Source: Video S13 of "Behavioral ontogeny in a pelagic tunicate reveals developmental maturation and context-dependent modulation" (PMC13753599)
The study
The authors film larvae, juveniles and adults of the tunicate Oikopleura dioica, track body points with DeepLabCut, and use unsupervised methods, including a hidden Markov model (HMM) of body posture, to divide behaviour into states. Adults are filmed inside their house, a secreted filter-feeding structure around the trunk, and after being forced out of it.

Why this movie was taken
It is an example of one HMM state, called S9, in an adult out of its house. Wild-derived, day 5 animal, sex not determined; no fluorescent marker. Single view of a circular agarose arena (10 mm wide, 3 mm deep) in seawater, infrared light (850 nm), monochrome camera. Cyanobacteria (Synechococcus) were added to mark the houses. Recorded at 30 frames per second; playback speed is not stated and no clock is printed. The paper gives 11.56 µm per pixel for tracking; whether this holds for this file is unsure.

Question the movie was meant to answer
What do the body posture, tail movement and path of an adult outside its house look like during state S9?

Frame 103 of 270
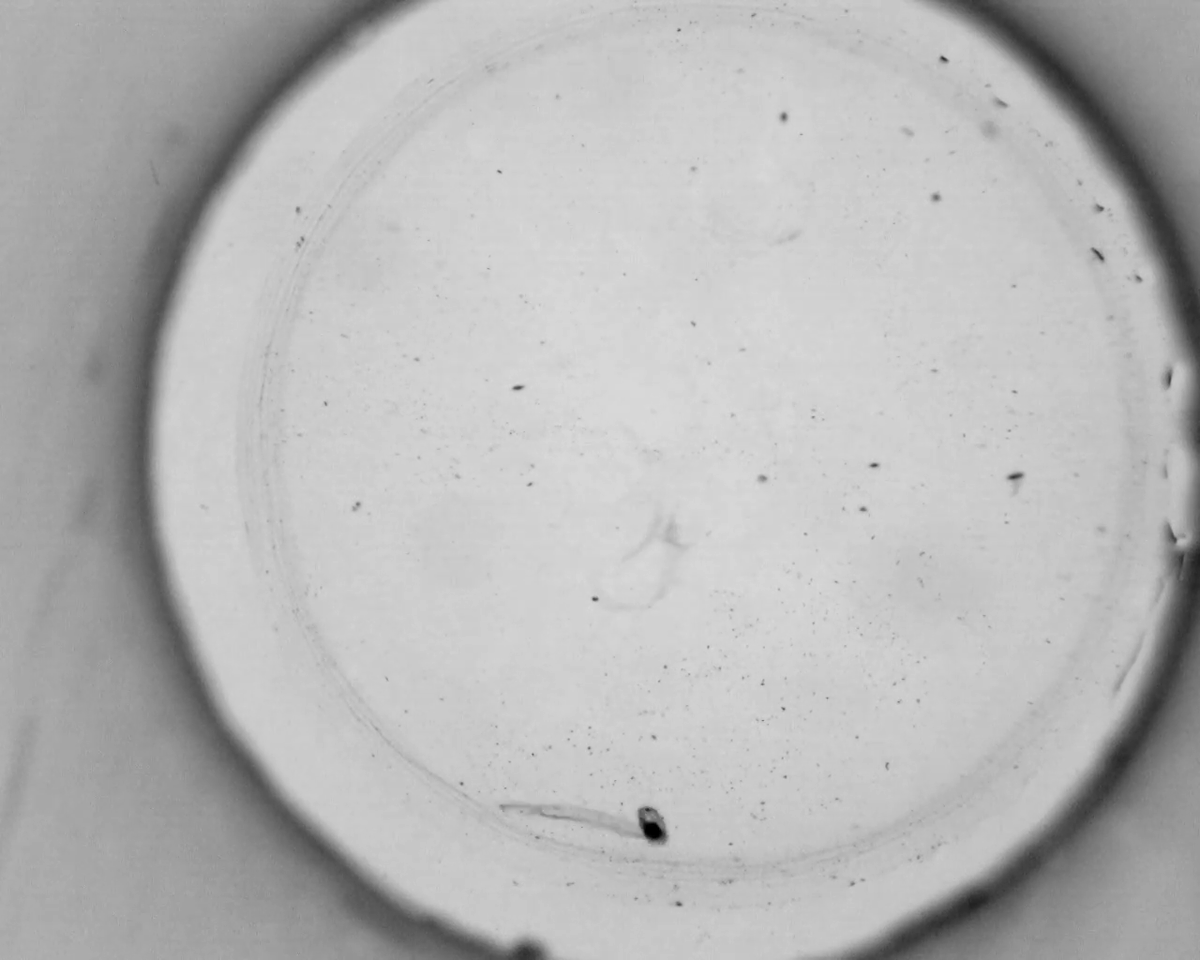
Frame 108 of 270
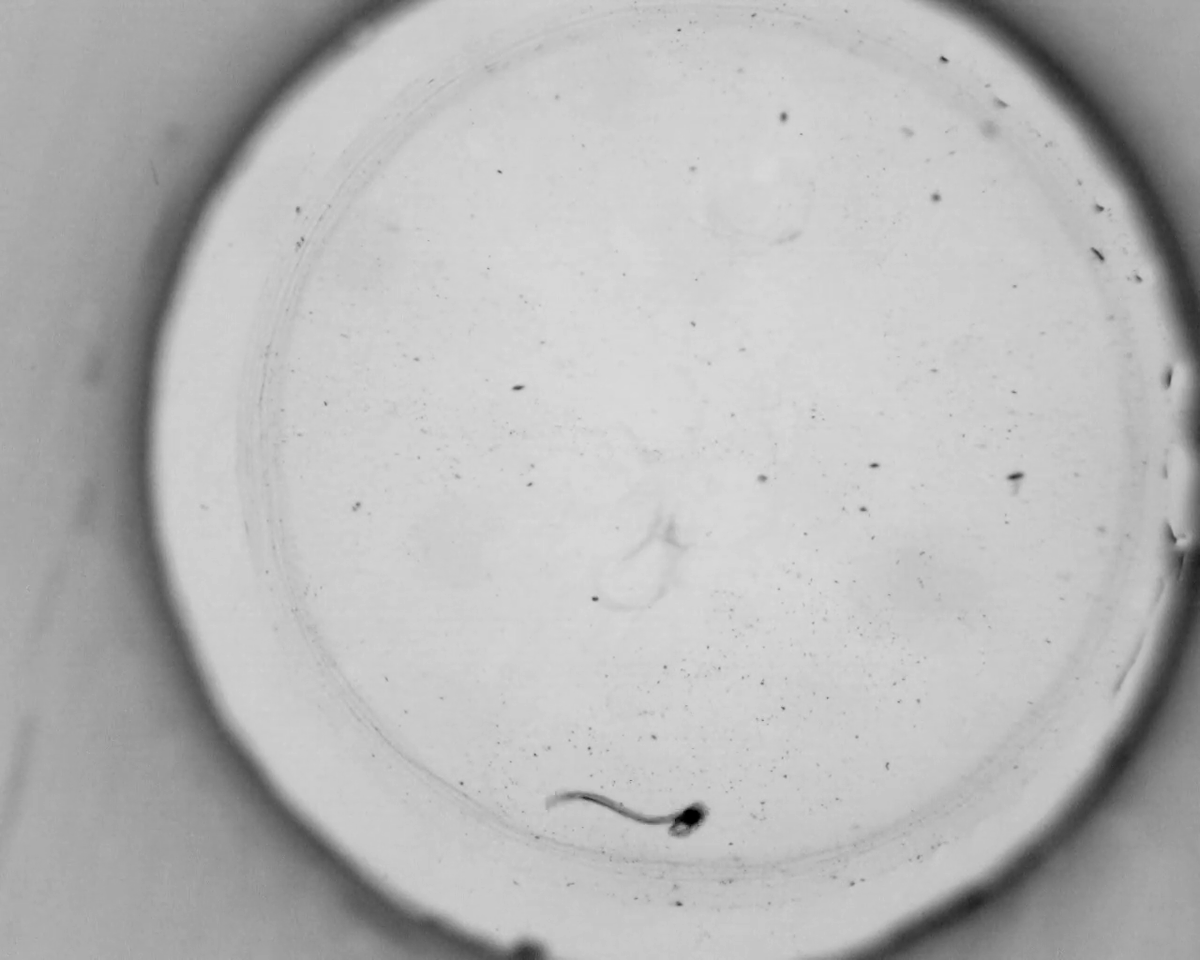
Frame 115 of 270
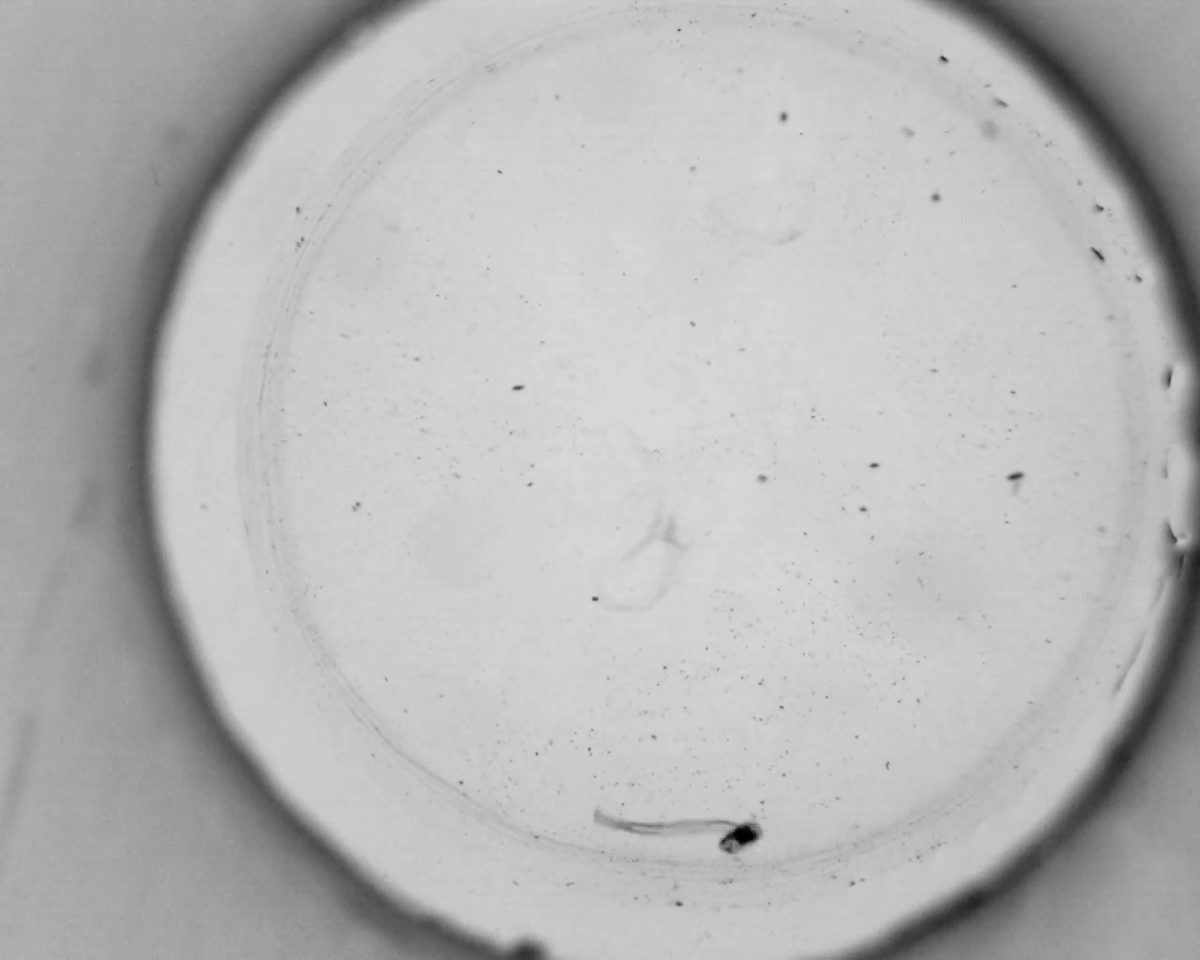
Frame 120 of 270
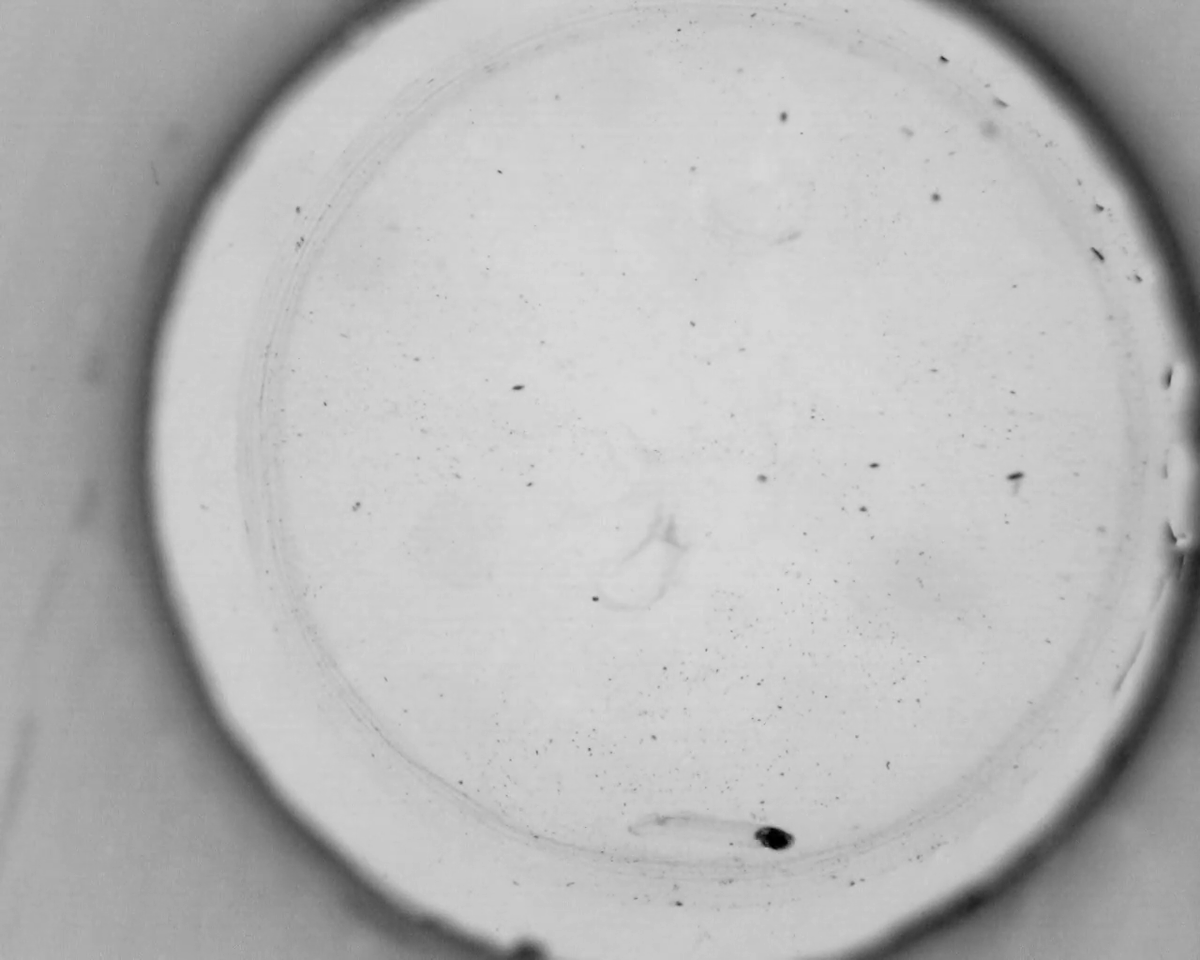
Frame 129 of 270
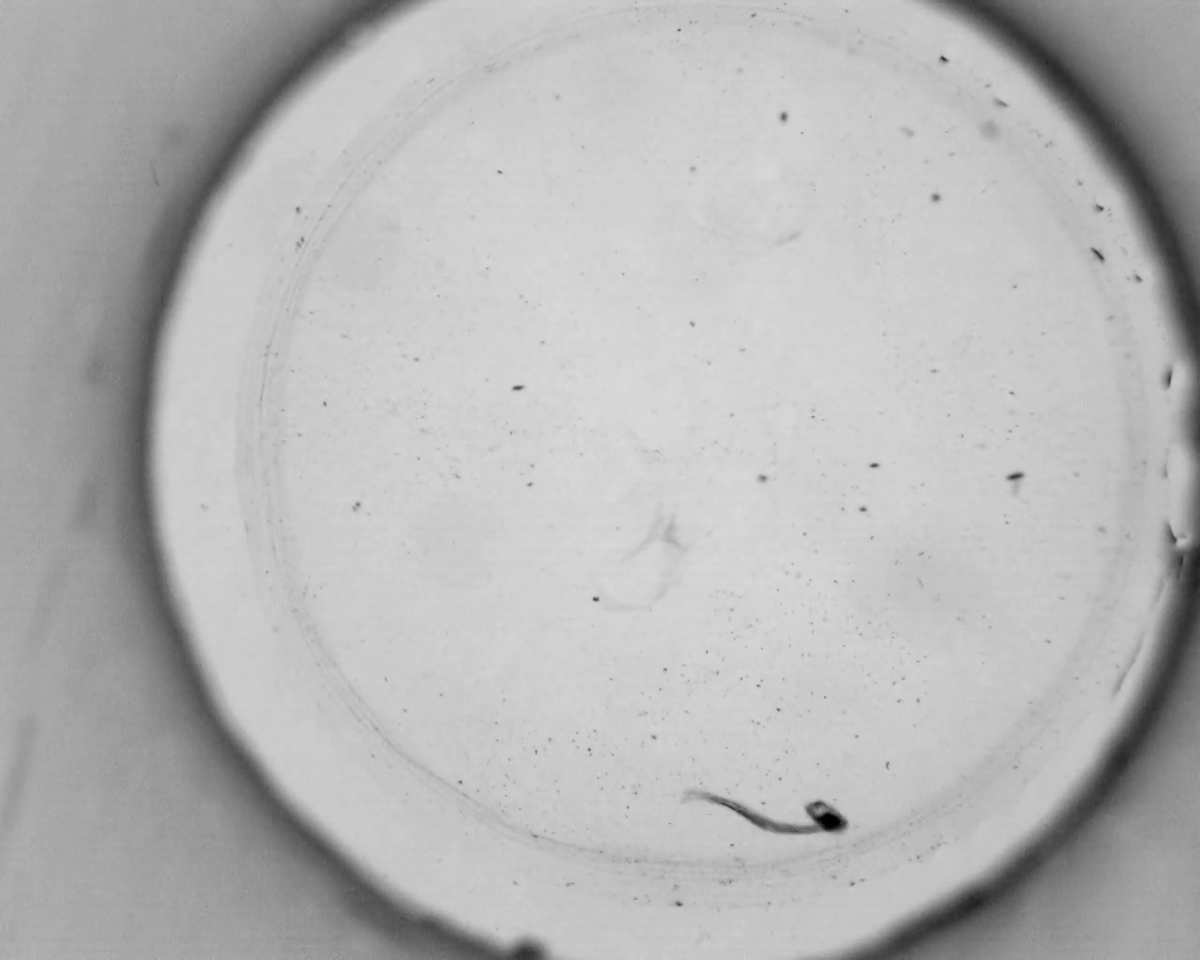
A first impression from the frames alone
Regular long-axis rolling with unequal halves, consistent with one-directional corkscrew swimming. The tail alternates between thin and dense (edge-on, e.g. 108, 129, 164) and broad and pale (face-on, e.g. 120, 147, 162, 170-177). The trunk's clear part changes side or is lost behind the opaque mass in step with it. Matching edge-on views recur every 26-29 frames, about 0.9 s if playback is real time. Face-on phases alternate short (near 104-107, 133-135, 160-162) and long (near 117-126, 139-152, 167-177), and the trunk looks short and wholly opaque mainly in the long ones. Two distinguishable faces coming round in turn favour continuous rotation over rocking. A plausible cause is the offset, oblique attachment of the trunk to the tail, or a twisted stroke. Rolling is clear; its single direction is inference and its handedness is unknown.

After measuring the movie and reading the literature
House-less sea tadpole rolls as it swims
While swimming outside its house, one adult Oikopleura turned over about its long axis once every 27-28 frames (0.9 s if playback is real time), one half turn lasting 8 frames and the other 19-21, most likely always in the same direction.

First, what could not be tested: one camera view gives no direct roll angle, and no other opened movie (0 of 5) has a comparable full-rate straight swim. The claim covers one animal, one three-cycle bout and two short bouts.

An adult Oikopleura without its house has a flat, ribbon-like tail and a trunk with an opaque and a clear end. When the animal rolls, the ribbon is seen alternately edge-on (thin, dense) and face-on (broad, pale), and the clear end changes side. Frames 97-183 show this in raw crops and in measurement. Edge-on peaks recur every 27-28 frames in two series (4 of 4 intervals); autocorrelation 0.72 against a shuffle 99th percentile of 0.63. The trunk's clear side follows with the same period, so the body turns and not only the tail. No frames are duplicated.

The half-turns are unequal in 3 of 3 cycles: about 8 frames through one face-on phase (A), 19-21 through the other (B). That alone does not show one-way rotation, since a quick roll and a slow roll back would look alike. The first reader's further clue, an opaque trunk in long phases, holds in 2 of 3 cycles.

A better test is whether A and B are different faces. The distal tail's denser edge lies on the lower side in 13 of 13 A frames and the upper side in 41 of 41 B frames, and profiles match mirrored better than direct in 9 of 9 cycle pairs. Short bouts at the start and end of the file fit the same rule, the last weakly: up-to-down passages go through A (4 of 4) and down-to-up through B (4 of 4). If the edge is body-fixed, this is a repeated full turn.

Against: the proximal tail shows no side in A (8 of 13), single frames 110 and 258 depart from the rule, and whole-trunk patches match better directly than mirrored. I put one-directional rolling at about 80% and sawtooth rocking at 13%. Helical path, handedness and cause are untested or inconclusive. Seconds assume 30 fps playback.

Searched source text, supplement text and supplementary Figures S5, S7, S8 and S9 show no roll; main figures were not available. Rolling is known in ascidian larvae (PMC8688927). New is only its occurrence, period and unequal halves in a house-less adult appendicularian.

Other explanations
1) Sawtooth rocking (quick roll one way, slow roll back through the same face), with a fin held tilted differently in each half. For: unequal durations alone fit it, and trunk patches match directly better than mirrored. Against: the dense edge changes side between A and B without exception in the main bout (54 of 54 frames in the runs) and distal profiles are mirrored in 9 of 9 pairs. About 13%.
2) Tail twist without trunk roll. Against: the trunk's clear part changes side with the same period. About 3%.
3) Stroboscopic aliasing of a fast tail beat at 30 fps. For: trunk length and tail bend vary over a few frames, so the beat is undersampled. Against: face-on views persist smoothly for 4-16 frames and the trunk follows. About 3%.
4) Focus, segmentation or playback artefact. Against: visible in raw crops, no repeated frames. About 1%.

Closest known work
Nearest opened: PMC8688927. Ciona larvae have left-handed helical myofibrils; it cites Grave 1920 for clockwise rotational swimming about the long axis in Amaroucium and Botryllus larvae and McHenry 2001 for body rotation in helical swimming of Distaplia larvae. Same: a tunicate tadpole-shaped swimmer rolling while beating its tail. Left as new: an adult appendicularian outside its house, its period, and the repeatable unequal half-turns.
PMC10688231 (opened): high-speed O. dioica tail kinematics with one free-swimming animal just out of its house; no rolling in the passages returned; cites McHenry.
PMC9617304 (opened): mature house-less Fritillaria show 'nodding' swimming; no roll in the passages returned.
PMC11095445 (listed in a check, not opened): salp chains spin and corkscrew by oblique jets.
PMC7617974 (listed, not opened): Chlamydomonas rolls at 1-2 Hz from a nonplanar beat.
Older appendicularian monographs and non-open papers could not be searched.

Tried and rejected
Clear-part fraction as an A/B discriminator: reverses in cycle 3. Signed loop area of clear side v opacity: same sign in 3 of 3 cycles (0.98, 0.73, 0.40) but small, shrinking, no null run, not relied on. Direct v mirror trunk patches: favoured direct, counted against. Proximal tail asymmetry in A: no side (8 of 13). Lateral-path helix: inconclusive, window equals period. S3: tracking locked onto the house. S12: no straight swim. Edge-asymmetry windows first chosen narrower (10 A, 30 B frames), then extended to every face-on frame in the runs (13 and 41) with the same result. My first version said figures could not be viewed; supplementary figures could and now have been.

